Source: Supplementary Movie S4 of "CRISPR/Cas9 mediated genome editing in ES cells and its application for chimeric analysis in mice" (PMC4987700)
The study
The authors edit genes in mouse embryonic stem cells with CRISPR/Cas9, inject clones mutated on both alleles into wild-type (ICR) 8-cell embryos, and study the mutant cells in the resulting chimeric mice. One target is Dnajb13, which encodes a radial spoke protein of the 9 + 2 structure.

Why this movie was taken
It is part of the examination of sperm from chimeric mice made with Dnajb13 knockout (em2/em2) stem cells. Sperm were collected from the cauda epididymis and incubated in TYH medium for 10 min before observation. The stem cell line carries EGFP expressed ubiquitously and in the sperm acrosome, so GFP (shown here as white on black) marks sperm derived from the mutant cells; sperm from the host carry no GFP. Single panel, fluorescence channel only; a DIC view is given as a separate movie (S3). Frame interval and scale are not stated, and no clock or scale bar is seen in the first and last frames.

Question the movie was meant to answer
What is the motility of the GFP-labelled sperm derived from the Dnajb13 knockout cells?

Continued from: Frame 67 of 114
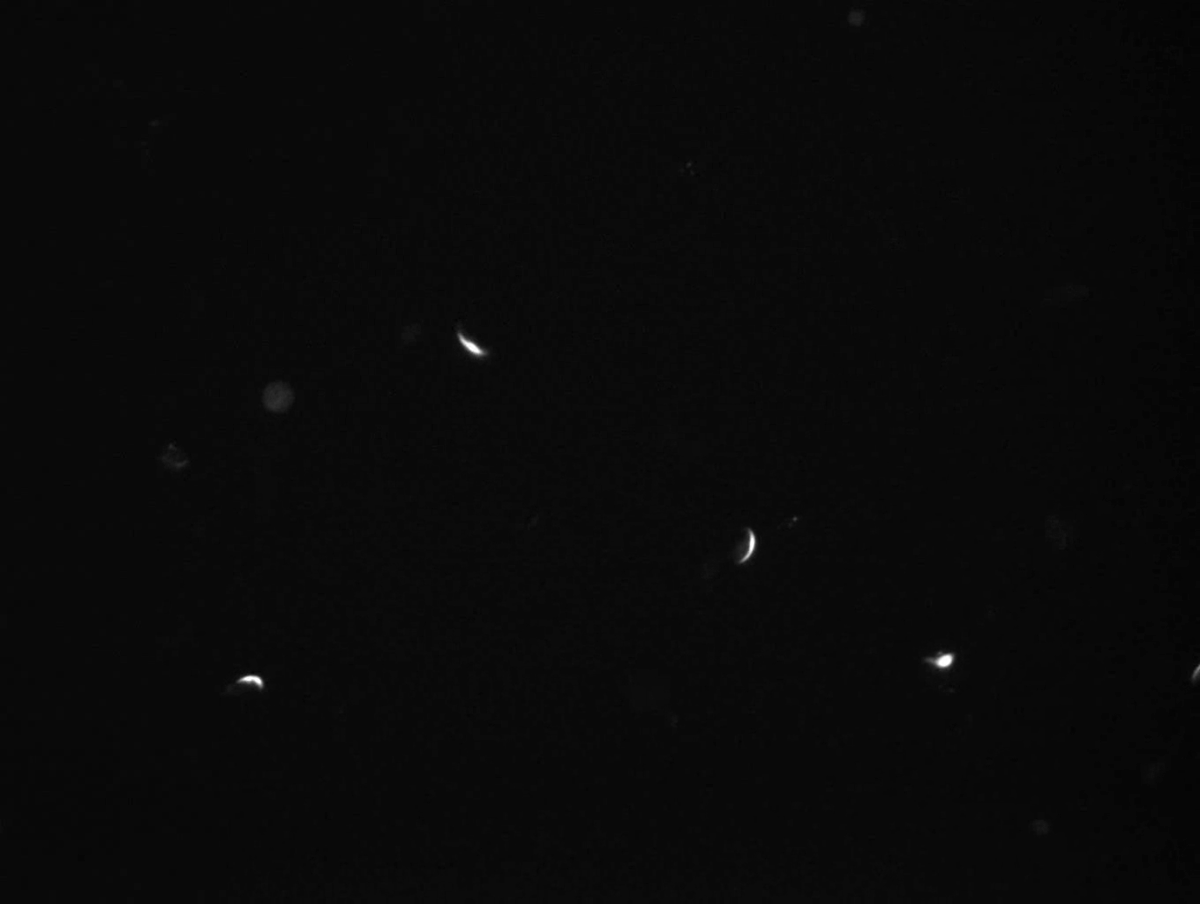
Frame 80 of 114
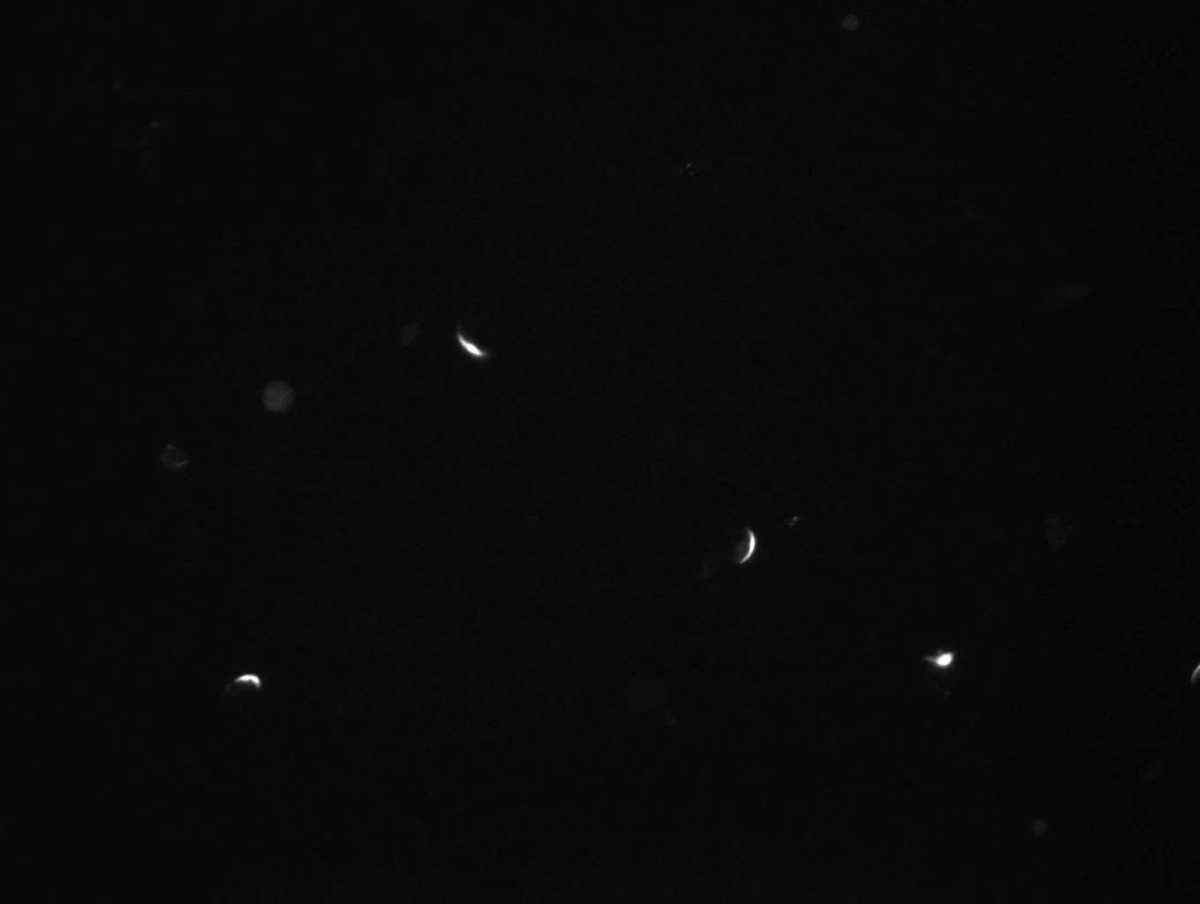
The mutant sperm did not visibly change: no labelled head swims, pivots or rocks, and each acrosomal crescent keeps its angle. The lower-left head slides by less than a tenth of its length, while a faint round body near the upper edge, probably a loose cell or residual droplet, drifts more than twice as far in a different direction. Passive movement therefore still accounts for everything seen.

The stillness is also unlikely to be the quiescence of sperm stored in the epididymis. In other work on mouse sperm, bicarbonate activates soluble adenylyl cyclase, and the resulting cAMP and PKA signalling raises the beat from 2-3 to about 7 beats per second in under a minute (PMC2991337). TYH normally contains bicarbonate and calcium, and these sperm had 10 minutes in it, yet none shows a burst of activity. Even unstimulated sperm in that work beat slowly, so complete stillness points to a block in the flagellum that should respond, as expected without DNAJB13, although dead or ATP-depleted cells would also fail to respond.

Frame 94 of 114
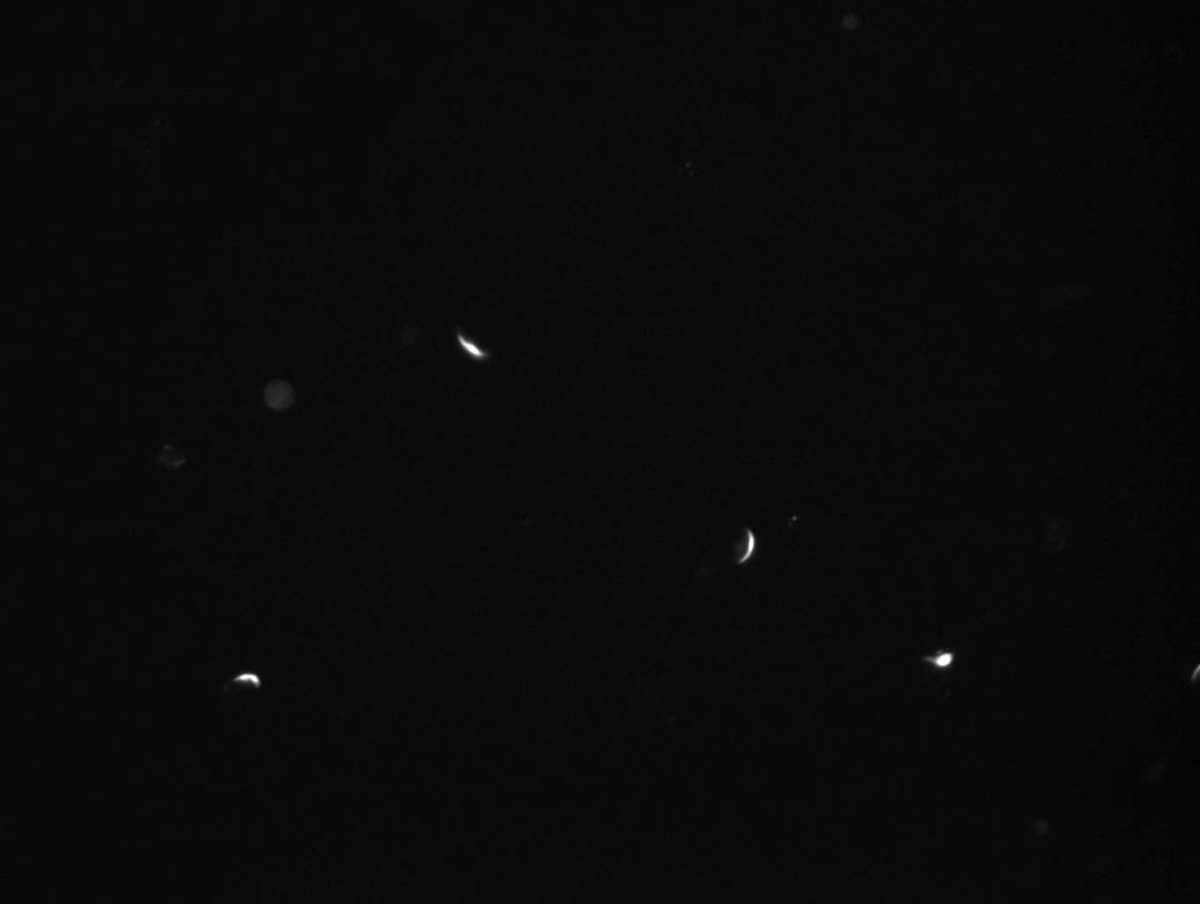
The mutant sperm did not visibly change: no labelled head swims, pivots or rocks, and each acrosomal crescent keeps its angle and brightness. The faint round bodies, probably loose cells or residual droplets, shift by only a small fraction of a head length, and the heads move no more than they do.

A chimera can help narrow the cause, because the mutant germ cells mature in at least partly wild-type surroundings. In other work, developing germ cells share RNA through cytoplasmic bridges, but only within one clone (PMC3045441), so host germ cells would not be expected to supply the missing DNAJB13. Reaching the cauda does not argue against paralysis either, because testicular fluid flow and contractions of the duct wall carry sperm there passively. Host sperm swimming in the same medium would be the decisive comparison, but the companion DIC recording of this field does not provide it: the unlabelled sperm there do not swim either, many have abnormal tails, and without EGFP their origin is uncertain. Vigorous host sperm may simply have left the field, so this view cannot by itself separate a genetic defect from poor viability of the sample.

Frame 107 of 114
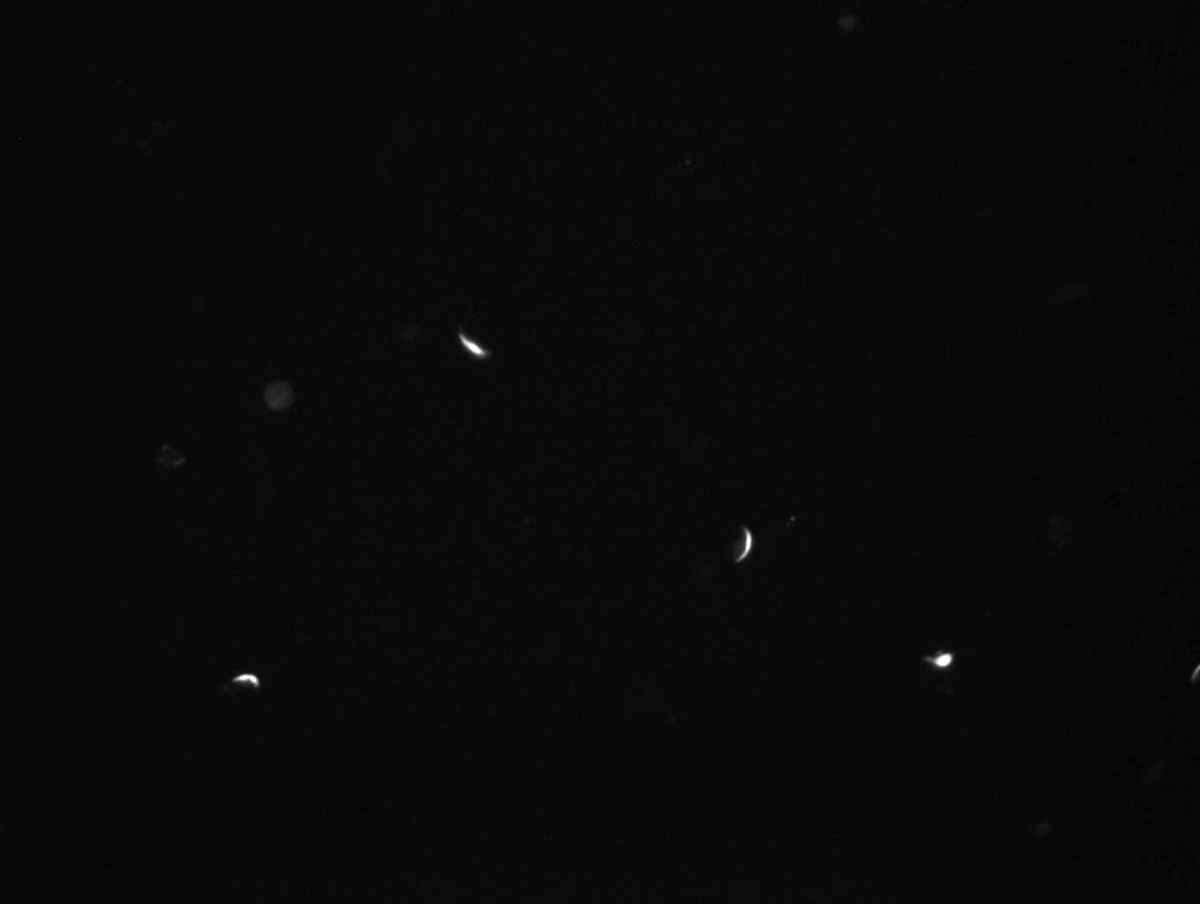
The mutant sperm did not visibly change their behaviour: none swims, pivots or rocks, and each acrosomal crescent keeps its angle. The central head slides by less than a tenth of its length, and a faint speck beside it shifts about half as far in nearly the same direction. The companion DIC view places that speck on the head of a neighbouring sperm whose tail passes close to the central one, so the two may be nudged together by fluid or by contact. The uppermost complete head slides less, roughly the opposite way. Passive displacement explains this better than flagellar drive, since the central head is carried along without turning.

Nearly the whole recording now shows the same outcome, so these few labelled sperm have no effective motility, as expected if DNAJB13 is needed to build or to run the flagellum. The movie establishes the immotility, not its mechanism. Electron microscopy of the axoneme could show whether the 9 + 2 structure is intact, while viability staining and ATP-reactivated, demembranated sperm would help separate an axonemal defect from death or lack of energy.

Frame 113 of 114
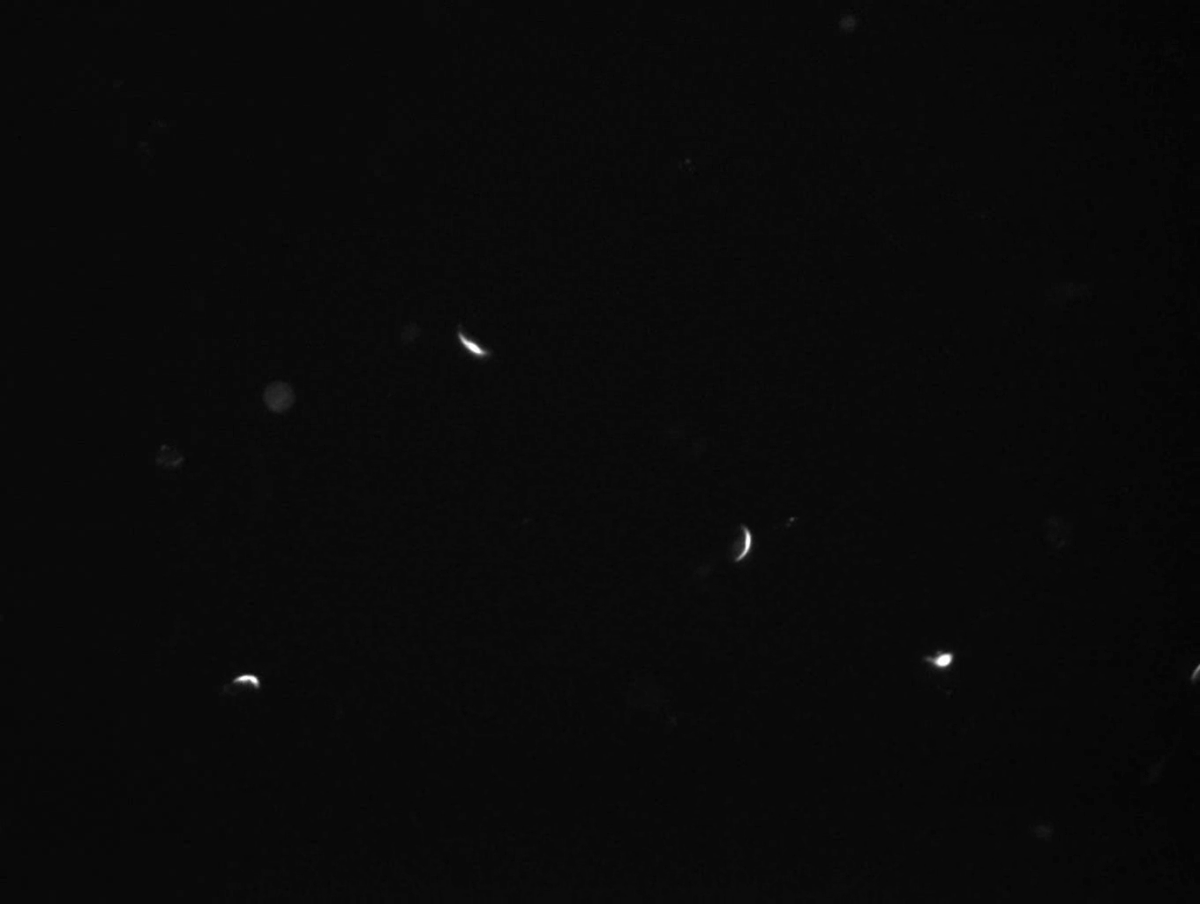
The mutant sperm end the recording as they began it, effectively immotile: no labelled head swims, pivots or rocks over these last frames, and each acrosomal crescent keeps its angle and brightness. The heads move less than the loose round body near the lower right, which drifts by a few hundredths of a head length.

The flagella themselves are probably badly built. The authors call these sperm short-tailed and show a separate sample as tailless, and in the companion DIC view of this field two of the labelled heads carry short, beaded tails only about three or four head lengths long. The uppermost complete head has a longer one, with a swelling along it. A normal mouse tail would be well over ten head lengths. So the stillness need not come from a full-length axoneme that merely lacks control. The acrosomes would fit such a tail defect, since the Golgi-derived acrosome and the centriole-templated axoneme are built by largely separate pathways during spermiogenesis. Cell death is still not excluded.

Sperm this still would be expected to fail at the uterotubal junction, since other work links passage there to motility as well as to sperm surface proteins. A chimera can reveal this defect because wild-type host cells let the animal survive the hydrocephalus and lethality reported when *Dnajb13* is lost throughout the body.

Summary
Mouse sperm swim when axonemal dyneins slide the outer doublet microtubules, with radial spokes and the central pair helping to shape that sliding into bends. DNAJB13 is a spoke protein. These mutant-derived sperm, recognised by EGFP in their acrosomes, showed no sign of effective beating from frame 1 to 113 (real time unknown). Four complete heads and one at the field's edge never swam or visibly rocked. The uppermost complete head wandered to and fro and ended up about a tenth of its length away by frame 80, then partly slid back by frame 113. The central head moved about a seventh of its length, mostly between frames 80 and 113. A faint round body near the upper edge drifted farther than either, so passive movement explains these shifts. The acrosomes kept their EGFP throughout, so the sperm showed no obvious acrosomal loss. The authors describe these sperm as short-tailed, and the companion DIC view of the same field shows stunted, beaded tails on two labelled heads, so badly built flagella are a likely cause of the stillness. Whether any assembled axoneme also fails to bend is untested.

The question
The labelled sperm have no detectable motility. The movie answers this clearly for the few cells in view: frames 1, 21, 51, 80 and 113 show each head at essentially the same place and angle, and the frames between them agree. It answers only partly for the mutant population, because few sperm are recorded, for an unknown time. Very weak tail twitching that leaves the head still cannot be excluded from this channel. The movie does not show that missing DNAJB13 is the cause, since viability is untested. The companion DIC view does not supply the missing control: the unlabelled sperm in this field do not swim either. Many of them look abnormal and their origin is uncertain, and motile host sperm may have left the field. Host sperm scored in the same sample, with a live-dead stain, are still needed.

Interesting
First, faintly fluorescent round bodies lie among the sperm, the brightest nearly as wide as an acrosomal crescent is long. The companion view shows this one as a free, smooth, rounded body, while the faint patch beside the uppermost head matches a swelling on that sperm's own tail. They may be shed mutant germ cells and residual cytoplasm, suggesting failed late spermiogenesis. Confidence is low to moderate, since autofluorescence or host cells could look alike. DNA staining, germ-cell markers and EGFP genotyping of sorted bodies would test this.

Second, one head shows a compact, bright acrosomal signal in every frame instead of a crescent. In the companion view this head lies against another sperm's tail, so it may be a tilted normal head, or it may be abnormally shaped. Tilt seems likelier, but confidence is low. Focus stacks with DNA and acrosome stains, scored against host sperm, would decide.

Third, mostly crescent-shaped acrosomes accompany short tails and complete immotility, suggesting that acrosome formation can proceed without DNAJB13 while tail building cannot. Confidence is moderate for gross shape and low for function. Electron microscopy, ionophore-induced acrosome reaction and injection of these sperm into eggs would test acrosome structure, its function and the competence of the nucleus.

